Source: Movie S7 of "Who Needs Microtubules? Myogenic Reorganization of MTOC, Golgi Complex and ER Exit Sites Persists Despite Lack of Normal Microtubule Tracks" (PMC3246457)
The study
The authors use the mouse skeletal muscle cell line C2, which differentiates from single myoblasts into multinucleated myotubes, and ask how the microtubule-organizing center, microtubules, Golgi complex and ER exit sites are rearranged and depend on each other. Part of the work follows microtubule growth in living cells.

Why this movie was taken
A living myotube expresses EB3-GFP, which binds the plus ends of growing microtubules and can appear as moving puncta ("comets"). The cell was treated with nocodazole (5 µg/ml, 1 hour, 37°C) to depolymerize microtubules, then washed three times; this recording follows the washout. The same cell before treatment is in Movie S6; a myoblast is in Movies S4 and S5. Single panel, confocal, apparently in inverted grey (darker = more EB3-GFP). Acquired at 1 frame/s once focus was restored; refocusing was needed in myotube recordings. Playback sampling, exact time after washout and scale are not given. The related figure legend says EB1-GFP; the movie caption says EB3-GFP.

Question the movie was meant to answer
After nocodazole is removed, when and where in a myotube do EB3-GFP comets appear, and does the signal around the nuclei change?

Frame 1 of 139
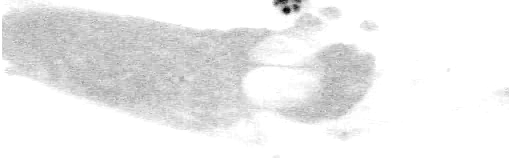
The myotube is at or near its microtubule-free starting point: EB3-GFP fills its cytoplasm as an almost even haze, with no convincing comets even in the close-up. EB3 recognises the GTP-rich cap of a growing microtubule and leaves as that lattice matures, so without growing ends it should be dispersed in the cytosol, as seen here. A still frame cannot exclude a few short or dim comets, and the faint grain is within noise.

Two large ovals lacking EB3-GFP lie side by side near one end of the cell, separated by a thin strand of cytoplasm. They are most likely nuclei, which exclude the protein, and their pairing fits a cell made by myoblast fusion. The signal shows no distinct rim around them.

That rim matters because differentiating muscle is known to move centrosomal proteins such as pericentrin and γ-tubulin from the centrosome to the nuclear envelope, which then nucleates microtubules. Nocodazole binds tubulin and blocks assembly; washing it out frees the tubulin pool to polymerise again. The first comets should therefore report where nucleation restarts: at the nuclear surface, at cytoplasmic sites such as Golgi elements, or from any drug-resistant microtubule remnants, which EB3 would not reveal unless they were growing.

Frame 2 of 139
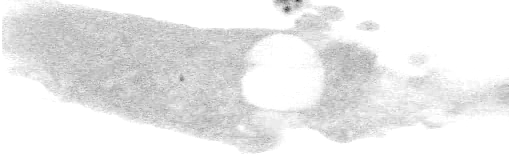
The myotube still shows no sign of microtubule regrowth: EB3-GFP remains dispersed through the cytoplasm, with no field of comets and no rim on the nuclei. Nearly all of the change comes from a shift in focal plane, since a cell could hardly remodel this much in one recording step.

The new plane reveals more of the cell's anatomy. The cytoplasm continues past the nuclei into a thin, tapering process, so my earlier placement of the nuclei near one end of the cell was wrong. The two nuclei now look pressed together, with only a trace of cytoplasm between them.

One compact EB3-GFP spot stands out in the cytoplasm, well away from the nuclei. A fainter mark lay at the same place before, so it is probably a stationary structure brought into focus. It could be a residual centrosome, a cytoplasmic nucleation site or an EB3 aggregate; comets emerging from it would support nucleation.

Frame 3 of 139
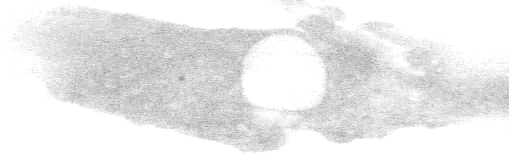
The myotube has still not visibly restarted microtubule growth: EB3-GFP stays dispersed, with no comets and no continuous enrichment around the nuclear region. Either too little tubulin is free of nocodazole to sustain growing ends, or the first microtubules are too few, short or out of plane to register.

The compact EB3-GFP spot holds its position, slightly fainter, and sends out no comets. A growing plus end would be expected to move on, so this favours a fixed structure or aggregate over a comet, but does not show that it nucleates microtubules.

The cytoplasm fades at the blunt end while more appears around the tapering process, which fits continued refocusing through a thick cell better than retraction. In this plane the EB3-free area is a single rounded void with no clear strand dividing it, so my earlier count of two nuclei is uncertain: they may overlap in depth, or this may be one lobed nucleus.

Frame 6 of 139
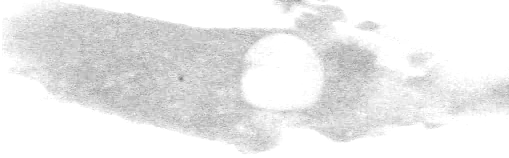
The myotube is still in the lag before visible regrowth: EB3-GFP remains dispersed, no puncta travel through the cytoplasm, and the nuclear boundary gains no rim. With successive recordings available, a population of bright comets should have shown up as displacement, so growing ends are absent, very few, or too dim to rise above the soluble pool.

The compact EB3-GFP spot keeps its position throughout and becomes slightly crisper, with nothing leaving it. That persistence strengthens the case for an anchored structure, such as a centrosome remnant or an aggregate, and makes a single growing plus end unlikely.

Cytoplasm returns at the blunt end while the tapering process thins and the patch beside the nucleus stands out more. Such opposite, smooth changes fit the focal plane still drifting through a thick cell rather than protrusion or local EB3 recruitment. The nuclear void now has a slight notch on its side facing the spot, consistent with a lobed nucleus or two overlapping nuclei.

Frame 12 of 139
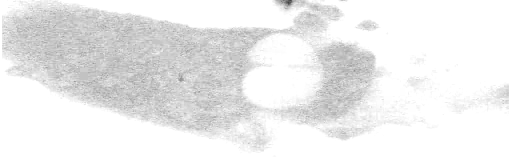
The myotube remains in the lag before visible regrowth: EB3-GFP stays dispersed, no punctum moves through several successive recordings, and the outer surface of the nuclei gains no rim. Growing ends therefore still seem to be absent, or too few or dim to detect.

The nuclear region is now clearly divided again. The notch facing the compact spot extends step by step into a thin strand of EB3-GFP across the whole void. This makes two closely pressed nuclei more likely than the single nucleus I considered, although a deep fold in one nucleus would look similar. The strand is fainter than the surrounding cytoplasm, so it probably contains soluble EB3 in a narrow gap rather than EB3 recruited to the nuclear envelope. The blunt end fills in as the tapering process fades, which again points to focal drift.

The compact spot stays anchored but looks weaker and less crisp, probably for the same reason, and still releases no comets.

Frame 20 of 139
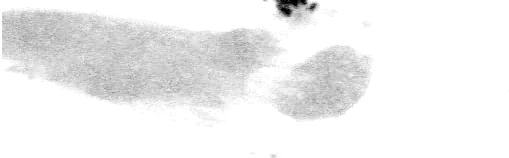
The myotube gives no sign that microtubule growth has resumed. EB3-GFP stays dispersed, no puncta travel, and no rim persists on the nuclei.

The strand between the nuclei first sharpens and persists over several recordings, strengthening the case for two closely pressed nuclei over a single lobed one. It grows no darker than the cytoplasm around it, so it still reads as soluble EB3 in a narrow cleft rather than recruitment to the envelopes. Haze meanwhile spreads over one nucleus, probably cytoplasm above or below it entering the optical section.

Then, in one step, cytoplasm covers much of the nuclear area, and a gap opening to the outside separates the main cell body from the rounded lobe of cytoplasm on the process side of the nuclei. A myotube could hardly be cut in two this fast; the plane has probably jumped toward a cell surface, where the cytoplasm dips between two bulges. The tapering process and compact spot fade from view, so the spot's loss does not show disassembly.

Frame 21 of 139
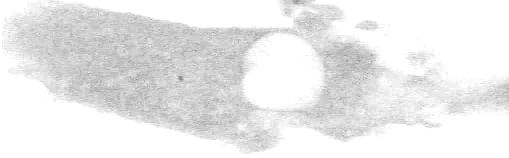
The myotube is still in the lag before visible regrowth. Refocusing has brought the optical section back through the nuclear region, and EB3-GFP is still dispersed through the cytoplasm, with no clear field of comets. The gap that seemed to cut off the lobe on the process side is gone and the tapering process is back. This supports a change of plane rather than a break and repair of the cell.

The compact EB3-GFP spot reappears at about its earlier place in the cytoplasm, so its disappearance was a loss of focus, not disassembly. Its persistence again favours an anchored structure or aggregate over a growing plus end, and no comets surround it.

The nuclear void has a clean edge. The thin cytoplasm squeezed between it and the cell surface is no darker than the cytoplasm elsewhere, so EB3 shows no recruitment to the envelope. The void again appears undivided, with only a slight notch, so the cleft probably does not span the full depth; overlapping nuclei and one folded nucleus both remain possible.

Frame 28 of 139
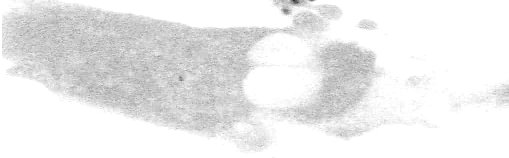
The myotube still shows no microtubule regrowth: EB3-GFP remains dispersed, no puncta travel, and neither nucleus gains a rim. The compact spot stays anchored, flickering slightly in strength, and sends out no comets.

The cell instead repeats its earlier sequence. The nuclear notch deepens into a thin strand of EB3-GFP crossing the void, while the tapering process fades steadily and the thick cytoplasm on both sides of the nuclei stays well filled. The same order of changes after refocusing is best explained by renewed focal drift. If the process is thin and lies flat on the substrate, the section is probably rising above it through the thicker cell body.

On that reading, the two nuclei, or lobes, are separated by a cleft at this higher level but overlap or merge lower down. The strand remains fainter than the surrounding cytoplasm, so it again fits soluble EB3 in a narrow gap rather than growing ends gathered at the envelopes.

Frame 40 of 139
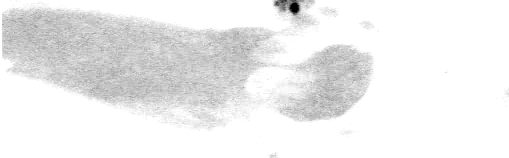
The myotube still shows no microtubule regrowth. EB3-GFP stays dispersed, no comets travel through the cytoplasm, and neither nucleus gains a rim, even while the nuclear region stays sharp for most of this interval.

The section keeps climbing through the cell, slowly at first and then abruptly. The tapering process disappears and the cell outline narrows. Then cytoplasm intrudes over parts of both nuclei, and the upper void opens to the outside, leaving the lobe on the process side joined to the main body mainly by a thin bridge. This repeats the earlier false "gap", so it fits a section grazing the cell's upper surface, where probably little cytoplasm covers the nuclei, rather than constriction.

The strand between the nuclei persists through most of the climb without darkening, further favouring two nuclei with soluble EB3 in the cleft. The compact spot fades, briefly returns at the same place, then vanishes with the last shift, so its loss again cannot be read as disassembly.

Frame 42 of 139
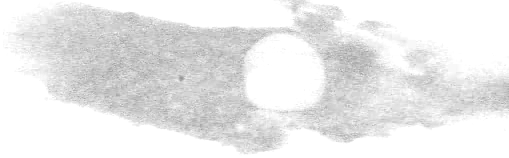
The myotube has still not visibly resumed microtubule growth. As the optical section drops back from the upper surface, EB3-GFP remains dispersed, with no convincing comets and no rim at the nuclear boundary; the thin cytoplasm beside it is no darker than elsewhere. Two recording steps are too few to exclude sparse growing ends.

The descent runs the earlier sequence in reverse. The cytoplasm first closes around the nuclei, with a notch and only a trace of the strand left, then surrounds one smooth, round void as the tapering process returns. The cleft is therefore confined to higher levels. I leaned too far toward two nuclei: one nucleus grooved from above fits equally well, as do two overlapping in depth.

The main body's far end fades as the process fills in, so that end probably lies higher above the substrate. The compact spot returns at its old place and sharpens, again favouring an anchored structure, but nothing is seen growing from it.

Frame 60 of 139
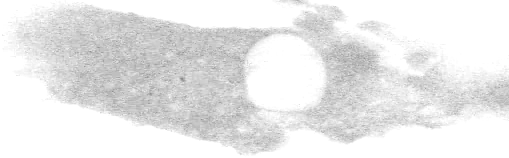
The myotube is still in the lag before visible regrowth, and this is the strongest evidence for it so far, because the nuclear outline and tapering process stay in nearly the same optical section throughout. EB3-GFP remains dispersed, and the few faint specks scattered through the cytoplasm and the blunt end come and go like noise, without forming tracks. In other cells EB3 comets advance by a few tenths of a micrometre per second, so a robust population should have shown displacement here. Probably few or no plus ends are growing in this plane, though sparse, dim ones could be missed.

A thin line of EB3-GFP borders the nucleus where the neighbouring cytoplasm is pale. It is already present at the start, does not strengthen, and is no darker than the main cytoplasm, so it does not show new recruitment to the envelope.

The compact spot stays anchored with only slight flicker. With focus steady, its failure to release comets weakens, but does not exclude, an active nucleating site.

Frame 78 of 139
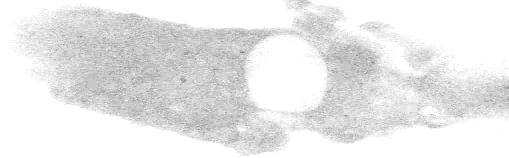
The myotube may be leaving the lag: for the first time a few compact EB3-GFP puncta rise above the soluble haze, though most EB3 remains dispersed. One lies at the nuclear margin on the side facing the process and stays there through most of the later views, so it behaves more like a fixed site than an advancing tip. Others hold nearly steady in the main cell body, between the nucleus and the cell's upper margin or closer to the anchored spot, and one appears far out in the process.

The last to appear gives the first hint of movement. It emerges at the nuclear edge facing the main body and shifts a few hundredths of a nuclear width away from the nucleus. These could be the first short microtubules capturing EB3 as free tubulin recovers, starting at scattered sites, some at or near the nuclear envelope. The displacement is still close to what noise could produce, and small aggregates or structures entering focus remain possible.

The nucleus gains no continuous rim, so any recruitment there is local. The original spot stays anchored, and the new puncta cannot be traced back to it.

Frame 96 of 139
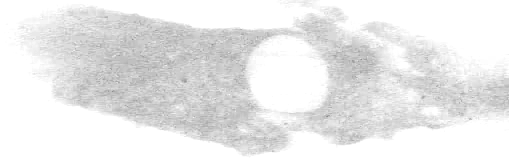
The myotube still appears to be at the threshold of regrowth. Sparse EB3-GFP puncta keep appearing above the soluble haze, but they do not build into a field of comets. More of them now lie in the cytoplasm between the nucleus and the process, and several recur at nearly the same place, including one at the outer edge of the dense patch there and a later one within it.

A few do move. One appears beside the nuclear margin facing the process and advances slowly outward, roughly doubling its small distance from the nucleus before fading. Another near the lower cell margin slides briefly toward the nucleus. A third starts near the nucleus's lower corner and begins to move toward the process. Such short, directed shifts fit brief growth of short microtubules while tubulin is still limiting, although the tracks are too short to exclude drifting aggregates.

Two of these movements begin close to the nucleus, so nucleation at or near the envelope remains possible alongside cytoplasmic sites, but the fixed punctum at the margin fades early and no continuous rim forms. The original spot stays anchored, strengthening briefly and then fading, without releasing a traceable comet.

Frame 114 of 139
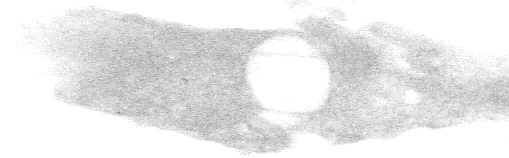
The myotube now gives its first convincing microtubule growth. A short EB3-GFP streak near the blunt end, just inside the cell margin, advances along the long axis toward the nucleus in nearly every view, at a steady rate, and covers about a fifth of a nuclear width. A second streak nearby travels parallel to it and dims, and by the end a third has started the same way in the main body. The cell outline and anchored spot barely shift, and straight, steady motion argues against diffusion. These are probably single plus ends growing slowly; motor transport of aggregates is not formally excluded.

Growth is not confined to the periphery or to one direction. Another punctum skims along the lower margin of the nucleus toward the main body, covering about a sixth of a nuclear width and keeping close to the edge. One beginning near the nucleus's lower corner moves outward toward the process, while two further out shift only slightly. Some microtubules therefore grow beside the nuclear surface, although where they were nucleated is not seen.

Only a handful of ends are visible at once, and the nucleus gains no continuous rim. The anchored spot weakens without releasing a track. A faint band strengthening across the nuclear void suggests focal drift, which could hide some ends.

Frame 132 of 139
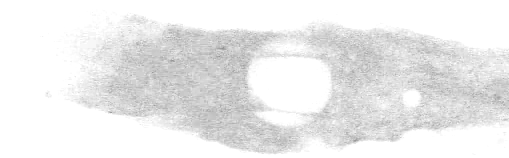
The myotube continues to grow a few microtubules, slowly but persistently. Near the blunt end an elongated EB3-GFP punctum advances along the long axis toward the nucleus, covering at least a tenth of a nuclear width before refocusing removes it; it lies in line with the streak that dimmed there earlier and may be the same tip. The tip that started in the main body keeps moving the same way and covers about a quarter of a nuclear width, joined late by two neighbours. The nucleus stays put, so such steady runs fit growing plus ends far better than diffusing aggregates. Their slow pace is consistent with tubulin still limited by residual nocodazole, which the movie does not measure.

Other puncta do not travel. Several along the lower margin recur in place, and one in the process stays fixed, flickering, through much of the interval. No comet field builds.

The nucleus gains no continuous rim. A band of EB3-GFP strengthens across one side of the nuclear void while the one opposite thins, and both stay paler than the cytoplasm, so they fit soluble EB3 in shallow grooves or overlying cytoplasm. An abrupt refocus late in the interval takes away the blunt end and fills in the process side, so the section is probably lower. I was therefore too firm in confining such clefts to higher levels; a single folded nucleus gains ground. A small round void beyond the nucleus is probably a vacuole.

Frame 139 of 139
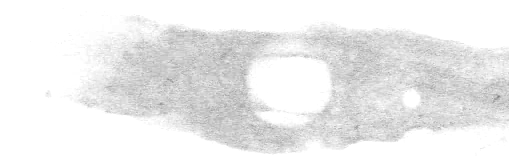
The myotube ends the recording without a recovered microtubule array, but with a few ends still growing. Most EB3-GFP remains dispersed. The persistent tip in the main body slows and fades short of the nucleus. A punctum nearer the middle of the main body moves the other way, away from the nucleus, by about a tenth of a nuclear width, and ends as a short streak. Growth therefore runs in both directions along the cell, as expected if microtubules start at scattered sites.

One punctum travels along the band that crosses the nuclear void, advancing toward the process side by about a tenth of a nuclear width and standing out from the paler band around it. A plus end is probably growing through the narrow cytoplasm in a groove beside or over the nucleus. This places growth at the nuclear surface but does not show that it was nucleated there. The bands otherwise persist without spreading into a rim, so EB3 shows no envelope-wide recruitment.

Far from the nucleus on the process side, the fixed focus seen earlier strengthens and looks slightly elongated or split at the end. It could be plus ends clustered at a cytoplasmic nucleation site, but an anchored aggregate is equally plausible, because no comet leaves it. Overall, the cell shows sparse, slow growth both in the cytoplasm and beside the nucleus.

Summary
EB3-GFP binds the GTP-rich caps of growing microtubules, so it reports growth rather than total polymer. After nocodazole, this myotube holds EB3 mainly as a soluble pool, whereas the same cell before the drug (Movie S6) is full of long comets. Times are frame numbers, because playback sampling is unknown.

From frames 1 to 60, EB3 stays dispersed with no convincing tracks. Frames 42–60 are the best evidence for this lag, since the focal plane is nearly steady. The apparent gaps, cleft and vanishing process in frames 1–42 repeat and reverse with refocusing, so they reflect optical level rather than cell remodelling.

From about frames 61–78 a few compact puncta rise above the haze. Short directed shifts appear between frames 73 and 96, some starting beside the nucleus. From about frame 95 growth is convincing: at least three tips run straight and steadily along the cell's long axis toward the nucleus, one for about 30 frames and about 0.4 of a nuclear width. Others move the opposite way, skim the nuclear margin (frames 103–111) or follow a groove across the nucleus (frames 133–139). Tips advance by only about 1–2% of a nuclear width per frame, with short comets; clear comets in Movie S6 are longer and mostly faster, if sampling is equal. EB signal is known to scale with assembly rate (PMC6398475), so slow growth with limited free tubulin is a likely cause. No dense comet field forms.

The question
The movie answers much of it. Growing ends appear late and sparsely: candidates from about frames 61–78, convincing tracks from about frame 95. They lie in the cytoplasm, including near the blunt end, and also beside the nucleus. Steady straight motion makes drifting aggregates unlikely, though motor transport is not formally excluded.

The nuclear surface gains no continuous EB3 rim, and the bands in the nuclear void stay paler than the cytoplasm. A fixed punctum sits at the nuclear margin in frames 64–78, and a few tracks start within about a tenth of a nuclear width of the nucleus and head outward. Envelope or near-nuclear nucleation is therefore weakly supported, but no origin is resolved and no burst of comets leaves the nucleus. In other differentiating muscle cells, regrowth starts from both the envelope and pericentrin-positive cytoplasmic seeds within five minutes of washout (PMC5640514). Focus changes and unknown time since washout limit comparison.

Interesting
1. An anchored EB3-GFP spot sits in the main cytoplasm, clear in frames 42 and 78, and returns after refocusing until the section sinks near frame 119. Movie S6 shows a similar spot at a comparable place before the drug, with comets close by, so it is probably not a drug product. It releases no traceable comet here, unlike the myoblast in Movie S5, where a juxtanuclear spot becomes an aster. It could be a centrosome remnant, a Golgi-associated site or an aggregate. Staining the same cell for pericentrin, γ-tubulin and GM130 would test this.

2. The nuclear void looks split in frame 12, round in frame 78, and squarer with straight bands in frame 139. A similar strand crosses it before the drug in Movie S6, so a groove, or two overlapping nuclei, probably predates nocodazole. Focal level explains most of the later change, and confidence in drug-related deformation is low. Z-stacks with DNA and lamin labels would decide. A tip running along one band suggests that the groove can carry microtubules.

3. An EB3-GFP focus on the process side is fixed from about frame 115 and looks elongated or split at frame 139. It might be a cytoplasmic nucleation site; confidence is low. In adult muscle fibres Golgi elements serve as such sites (PMC6759837). Longer imaging with labelled tubulin and a Golgi or ER exit site marker would show whether microtubules emerge there.

